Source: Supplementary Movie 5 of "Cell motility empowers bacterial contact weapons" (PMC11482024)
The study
The authors use models and engineered Pseudomonas aeruginosa PAO1 to study how surface twitching motility (Type IV pili) relates to contact-dependent inhibition (CDI), a weapon that delivers toxin to touching cells.

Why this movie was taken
It follows where the two strains lie in surface colonies started from different cell numbers. Wild-type attackers (mScarlet) and CDI-sensitive cells lacking the CDI operon (YFP), both motile, were mixed 1:1 and spotted on LB 1.5% agar. Images are thresholded and false-coloured: blue, attacker; orange, sensitive; white, agar without cells. Colour shows strain identity, not intoxication or death. Four separate colonies are shown, by inoculum OD600: 1.0 (top left), 0.1 (top right), 0.01 (bottom left), 0.001 (bottom right). One fluorescent snapshot every 30 min; each panel has its own clock (h:min), starting at 00:30, and the panels stop at different times (the longest at 12:30). The black scale bar's length is not given in the text available.

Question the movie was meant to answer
How does the spatial arrangement of the two strains change over time, and does it depend on starting density?

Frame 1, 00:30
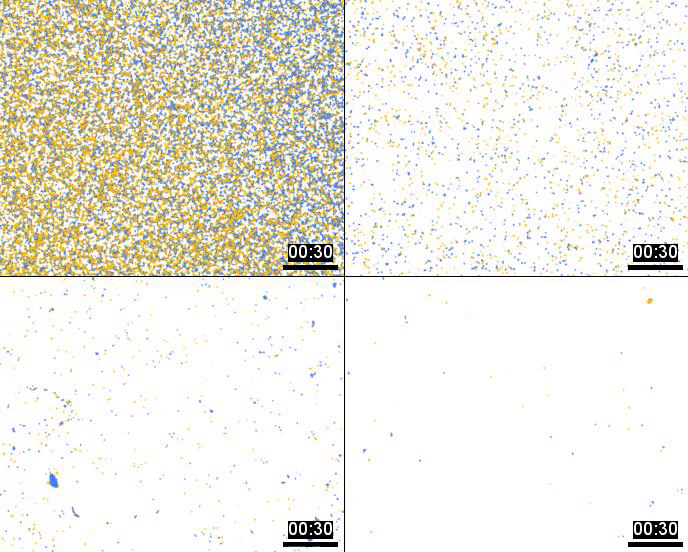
Two *Pseudomonas aeruginosa* strains have been set down together on agar, and the distance between founder cells decides how soon attacker meets target. In CDI systems generally, an attacker displays the long CdiA protein on its surface, exported through CdiB, and passes its toxic tip into a cell it touches; CdiI immunity protects siblings. The sensitive strain lacks the operon, so it has neither weapon nor immunity. Both strains twitch by extending, attaching and retracting Type IV pili. Growth alone tends to build clonal patches that meet only at their borders, whereas twitching could carry cells across those borders and multiply contacts. The experiment asks which arrangement emerges at each density.

At 30 minutes the pattern mainly reflects how the cells landed. At OD 1.0 the strains are finely interleaved, many already close enough to touch the other strain; attackers look richer toward one side, through uneven deposition or uneven thresholding. At OD 0.1 cells are scattered with open agar between them, and at 0.01 and 0.001 most founders are isolated, so CDI has few opportunities there. The large attacker patch at 0.01 and the small sensitive one at 0.001 are probably clumps deposited with the inoculum, being too big for 30 minutes' growth from one cell.

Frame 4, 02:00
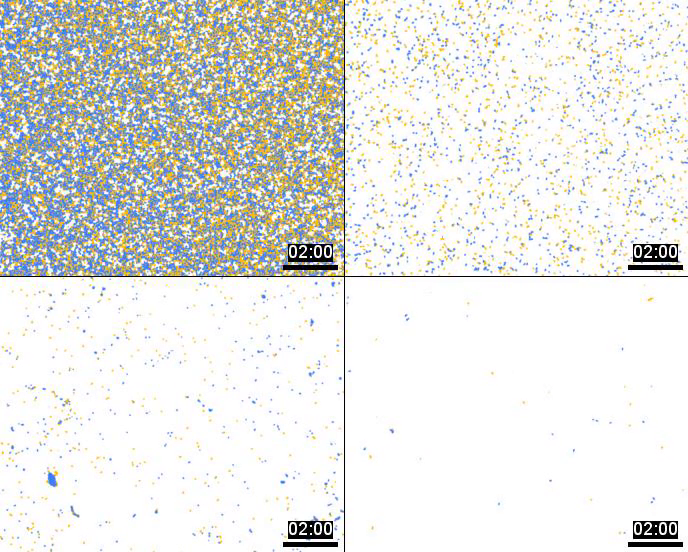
The founders are probably still emerging from lag: in the sparser colonies, most keep their places and relative positions over these 90 minutes. At OD 0.1 many spots become a little larger and more solid, consistent with a first division or two, with daughters remaining beside their mothers. At this resolution neither strain has twitched far enough to mix, so separated founders still offer CDI few targets.

At OD 1.0, cells cover more of the agar, mostly in the last half hour, and the strains stay finely interleaved. Growth probably closes these gaps, though thresholding may exaggerate it. The apparent attacker-rich side has switched to the opposite side, too fast for cells to have migrated or replaced one another; my earlier suggestion of uneven deposition now looks wrong, and uneven thresholding is likelier. It is therefore no evidence of killing.

At OD 0.001 the sensitive clump shrinks with no visible attacker beside it, so dispersal or fading below threshold is likelier than CDI.

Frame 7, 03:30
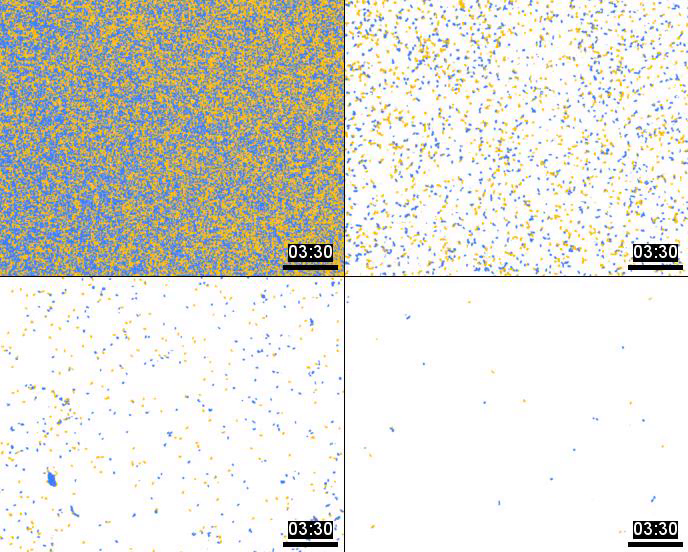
The founders have moved from lag into growth, and at OD 1.0 the two strains now form a continuous layer. Agar gaps are still open at 03:00 but gone at 03:30. The gaps shifted position between snapshots, so thresholding affects their detail, but complete closure fits division filling the remaining space. Cells probably also crawl: in the study's companion brightfield recording at this inoculum, cells visibly rearrange within a minute from about 02:00 to 02:30 onward. Because founders landed so close together, neither lineage had room to build a broad clonal patch, and twitching has no patches to break up. The layer stays finely interleaved, so many sensitive cells probably touch attackers. They remain abundant, with no clear loss, though intoxicated cells could still fluoresce.

At OD 0.1, microcolonies of both strains enlarge, mostly after 02:30, and some now reach neighbours. At 0.01 they thicken in place, still mostly apart. This favours local growth over twitching, and cells at both densities stay still in the companion recording, leaving CDI few contacts. At 0.001, a few new attacker spots probably crossed the detection threshold.

The large attacker patch at 0.01 has barely grown while its neighbours have, so my reading of a deposited clump is less secure; it may be inactive cells or fluorescent debris.

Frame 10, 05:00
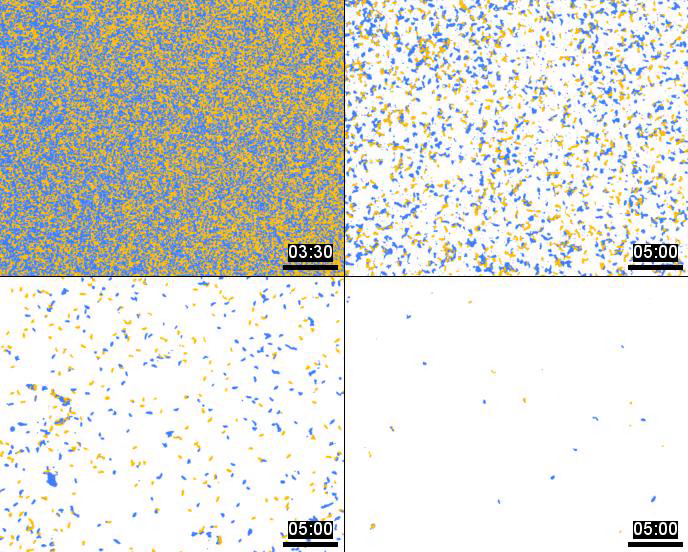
Division is now turning founders into small clonal microcolonies, and at OD 0.1 these are beginning to meet. Spots of both strains lengthen and thicken around their earlier positions, mostly after 04:00, and by 05:00 many join into short chains, some mixing attacker and sensitive segments. Single cells are not resolved here, but in the study's companion brightfield recording at this density daughters stay together as small, elongated rafts of rods lying side by side, and these rafts barely move. CDI contacts should therefore be rising, but mainly along borders. Attackers now look more abundant, but the shift appears within one snapshot at 04:00, so thresholding or reporter brightness could explain it. Fine specks on the agar at 05:00 could be dispersed cells or noise.

At OD 0.01 both strains elongate in place, still mostly separated except in one crowded cluster. The large attacker patch has gained only about a fifth in area while its neighbours' total area has more than tripled, so it is probably largely inert. At OD 0.001 spots barely grow and a few flicker or change apparent identity, probably near the detection limit. The OD 1.0 record stopped at 03:30, so it says nothing new about coexistence.

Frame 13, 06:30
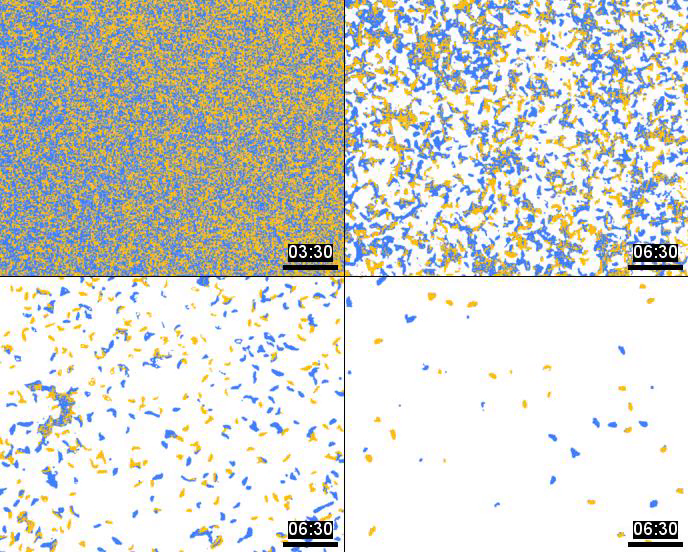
Microcolonies at OD 0.1 are growing into one another and linking into a branching network, and where the strains meet their territories begin to interpenetrate. Fine-grained mixtures of attacker and sensitive signal spread at crowded junctions, most clearly from 06:00, while less crowded microcolonies stay largely clonal. Division alone would tend to leave sharper borders, so pilus-driven twitching is probably carrying cells across them. The study's companion brightfield recording fits this: at OD 0.1, cells in the largest joined groups begin to shift within a minute at 05:30 to 06:30, while small isolated groups hold still. Thresholding overlapping fluorescence could add to the grain. CDI contacts probably now extend beyond the borders I emphasised earlier. Sensitive cells remain abundant, without obvious loss.

At OD 0.01, the crowded cluster fills into a similarly mixed crescent, while its isolated neighbours elongate and curve but remain single-strain. Age alone therefore does not set when mixing starts; encounter, or the crowding that comes with it, matters.

At OD 0.001, both strains jump in area together at 05:30, many spots appearing where faint founders were already visible in the first two hours, so these are founders regaining detection. They then grow in place, roughly doubling in area over the next hour. The sensitive clump that vanished earlier also returns in its original place, so it had faded below detection rather than dispersed. The agar specks at 05:00 vanish, favouring noise over dispersed cells.

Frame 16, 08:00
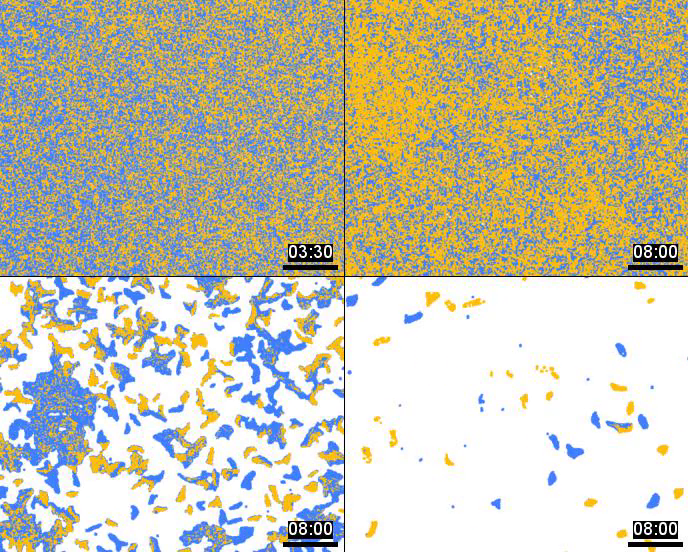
The OD 0.1 microcolonies have merged into a continuous, finely interleaved layer. Growing groups first surround the remaining agar at 07:30, then nearly close it by 08:00. Few clonal patches seen at 06:30 survive. Since division alone should have enlarged these patches, their breakup strengthens the case for twitching as a mixer, although thresholding may set the finest grain. In the study's companion brightfield recording at this density, cells rearrange most vigorously at 07:00 to 07:30, just as the patches break up here. Despite starting sparser, this colony now resembles the confluent OD 1.0 layer, probably giving attackers many CDI contacts. The gain in sensitive area, mostly in the final snapshot, is too sudden to indicate competitive success.

At OD 0.01, cells spread outward faster after 07:00. The mixed crescent fills into a broad patch with attackers prominent along its edge, and merging neighbours become speckled inside while many isolated groups remain single-strain. A group with no partner cannot show mixing even if its cells move, so this shows that encounter is necessary, not that it triggers the movement.

At OD 0.001, most lineages enlarge but stay apart; one attacker–sensitive pair now touches. Some sensitive spots break into dots only at 08:00, so thresholding is likelier than dispersal or killing.

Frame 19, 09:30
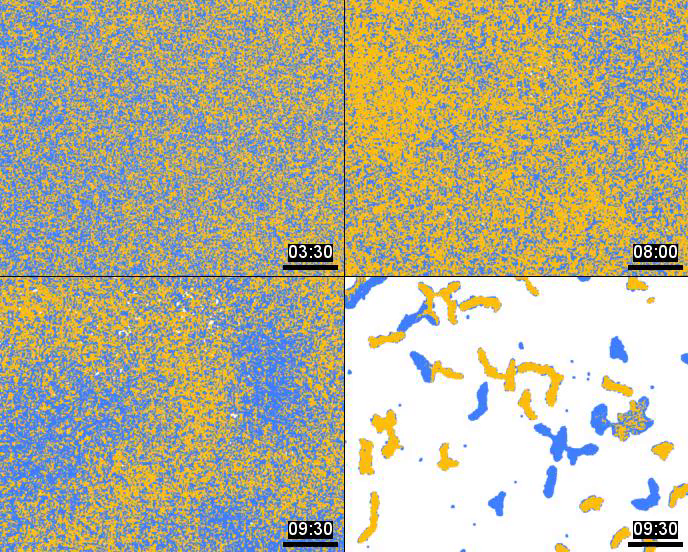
The OD 0.01 lineages have now met and merged into one nearly continuous, finely interleaved layer. Microcolonies join at 08:30, agar survives only as pockets at 09:00, and almost none remains by 09:30. Division can plausibly fill this space, but the breakup of clonal blocks again points to twitching. The mixing seems short-range, because broad attacker-rich and sensitive-rich zones persist roughly where each strain was concentrated at 08:30. CDI contacts are probably abundant almost everywhere, yet sensitive cells remain plentiful; the overall strain balance swings too abruptly to reveal killing.

At OD 0.001, same-strain neighbours fuse into clonal branches, while the attacker–sensitive pair touching at 08:00 becomes a speckled cluster by 09:00. Newer mixed contacts still have fairly clear borders, suggesting that mixing follows encounter with a delay. Dotted sensitive groups regain solid outlines, supporting a detection effect. Thin attacker rims now surround even isolated sensitive groups, so the edge enrichment I noted at OD 0.01 may partly be thresholding.

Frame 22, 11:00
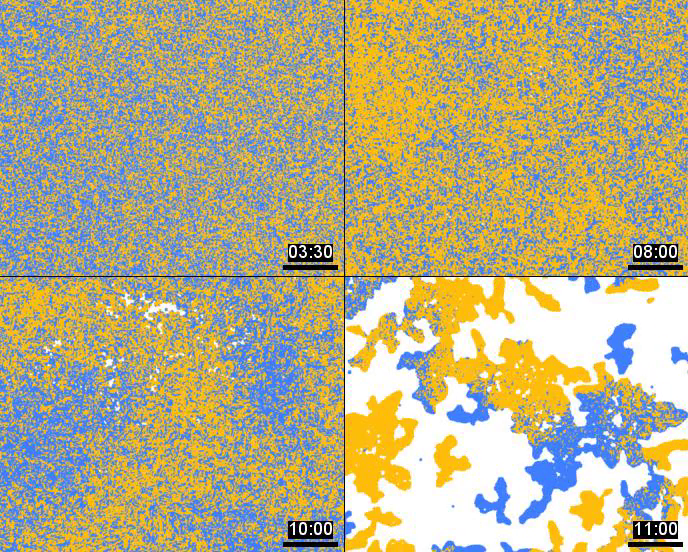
The OD 0.001 lineages are finally meeting, and each new encounter shows how quickly the strains mix. The central sensitive and attacker branches first touch at 10:00 along a fairly clean border; at 10:30 the border is lobed but still mostly sharp, with only a narrow speckled fringe, and by 11:00 a broad mixed zone reaches into both territories. Pairs already touching at 09:30 intermix sooner. Growth brings lineages together: the covered area rises about 1.4- to 1.5-fold every half hour, from about 14% of the field at 09:30 to 45% at 11:00, much as in the preceding hour. The rush over the agar is therefore largely steady exponential growth rather than a change of pace. Twitching probably then carries cells across the border; in the study's companion brightfield recording at this density, movement builds from 09:00 and becomes strong by 11:00.

Single-strain groups without a partner stay unmixed despite equal age, and large patches keep clonal cores. That argues against speckling as a general thresholding artefact of thicker growth. CDI contacts are therefore rising late and locally, with no visible retreat of sensitive cells.

The thin attacker rims have largely disappeared, supporting a detection effect. The OD 0.01 record ends at 10:00 with agar gaps wider; sudden signal loss in both strains favours thresholding over killing.

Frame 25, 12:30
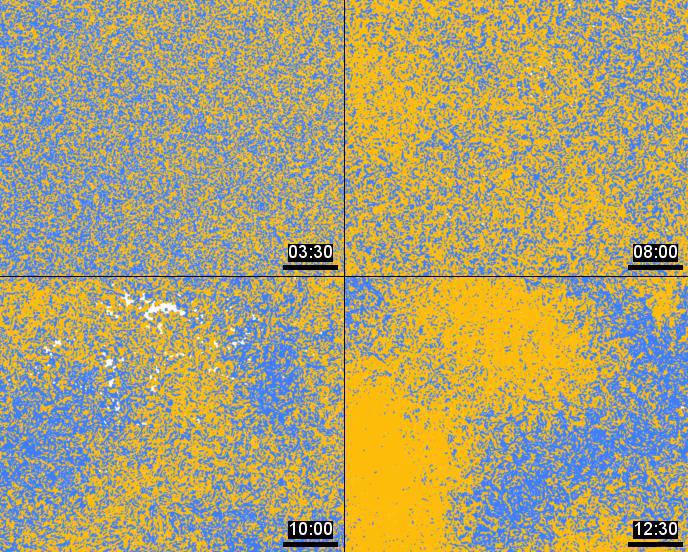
The last colony, begun at OD 0.001, has closed into a continuous layer, and twitching has probably mixed the strains wherever their lineages met. By 11:30 the central groups are finely interleaved across their junction and smooth clonal outlines turn ragged and loosened, as if cells were moving out from the edges. Cells fill most remaining agar by 12:00 and all of it by 12:30. The covered area grows no faster in proportion than before, so it is the loosening, not the speed, that points to spreading on top of division; the study's companion brightfield recording likewise shows loosely packed, moving cells at 11:30 at this density. The agar that reopens in one corner at 12:00, where cells lay before and after, is likelier a detection lapse than clearance.

Mixing stays local: attacker-rich and sensitive-rich zones persist near their parent lineages. Two large sensitive territories, together about 30% of the field, remain nearly clonal, with attackers covering only 1–2% of them, some perhaps noise. Their interiors probably escape most CDI contact.

Lower density therefore delays mixing and leaves coarser patches: the three denser colonies end interleaved almost throughout, and this one only in part. Sensitive cells persist, but killing cannot be judged from strain identity. The other records have ended.

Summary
*Pseudomonas aeruginosa* attackers can deliver CDI toxin only to cells they touch, so growth, twitching and founder spacing together set their opportunities. At OD 1.0 founders landed nearly touching (00:30) and closed into a finely interleaved layer by 03:30, with little room for clonal patches. Sparser founders first built single-strain microcolonies. At OD 0.1 these met from about 05:00, were speckled at crowded junctions by 06:30 and formed an interleaved layer by 08:00. At OD 0.01 most stayed clonal at 06:30, then merged by 09:30 into a mixed layer with broad strain-rich zones. At OD 0.001 elongated clonal groups were mostly still apart at 09:30, with one mixed cluster; the layer closed by 12:30, mixed across most junctions but with two large sensitive territories still nearly clonal. Division alone should enlarge patches with clear borders, so twitching probably carried cells across them. A companion brightfield recording at the same densities shows cells starting to move as each colony crowds. In other work, PAO1 mixes close to randomly on stiff gels where it twitches well, and stays in clonal colonies on soft gels where it hardly moves (PMC10259483). Sensitive cells persisted throughout, but strain identity cannot show intoxication.

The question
The strains go from separated founders, through clonal microcolonies, to a layer interleaved wherever lineages met, and density sets the timing and final grain. OD 1.0 is finely mixed at 03:30 and OD 0.1 at 08:00; OD 0.01 keeps strain-rich zones at 09:30 to 10:00. At OD 0.001 about 30% of the field is still nearly clonal sensitive territory at 12:30, whereas none of the denser colonies keeps a comparable patch. The movie answers the arrangement question clearly in broad outline, but only partly in detail: there is one colony per density, the records end at different times, and thresholding affects the finest grain and the strain balance. It has no non-twitching control, so the role of pili is inferred, and it cannot measure killing.

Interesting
First, mixing lags behind contact. At OD 0.001 the central lineages touch at 10:00, keep a mostly sharp border at 10:30 and are broadly mixed at 11:00. The delay could be the time cells need to cross, or to start moving. Moderately sure; single-cell tracking with and without *pilA* would test it.

Second, movement seems to begin with local crowding rather than at a fixed age. In the companion recording cells start rearranging at about 02:00 to 02:30 at OD 1.0, 05:30 to 07:00 at 0.1, 08:00 to 08:30 at 0.01 and 09:00 to 11:00 at 0.001. At OD 0.1, large joined groups move while small isolated ones hold still. This could also explain closure times that do not scale evenly with dilution (roughly 03:30, 08:00, 09:30 and 12:30), though lag may differ. The covered area at OD 0.001 grows steadily, by about half every 30 minutes from 09:00 to 11:00, so a late speed-up of spreading is not needed. Moderate confidence in the link with crowding, low in its cause; replicate colonies with cell counts and a pilus-activity reporter would help.

Third, two large sensitive territories remain nearly clonal at 12:30, despite mixing around them. They could shelter their interiors from CDI, or simply await invasion: companion cells at this density are still moving at 14:00. The sensitive share of the covered area there also rises, from about half at 05:30 to two thirds at 12:30, partly before most contacts form; thresholding may contribute, but attackers gain no visible ground. Fairly sure of the patches, unsure of shelter; longer imaging with a death stain and a CDI-inactive attacker would test it.

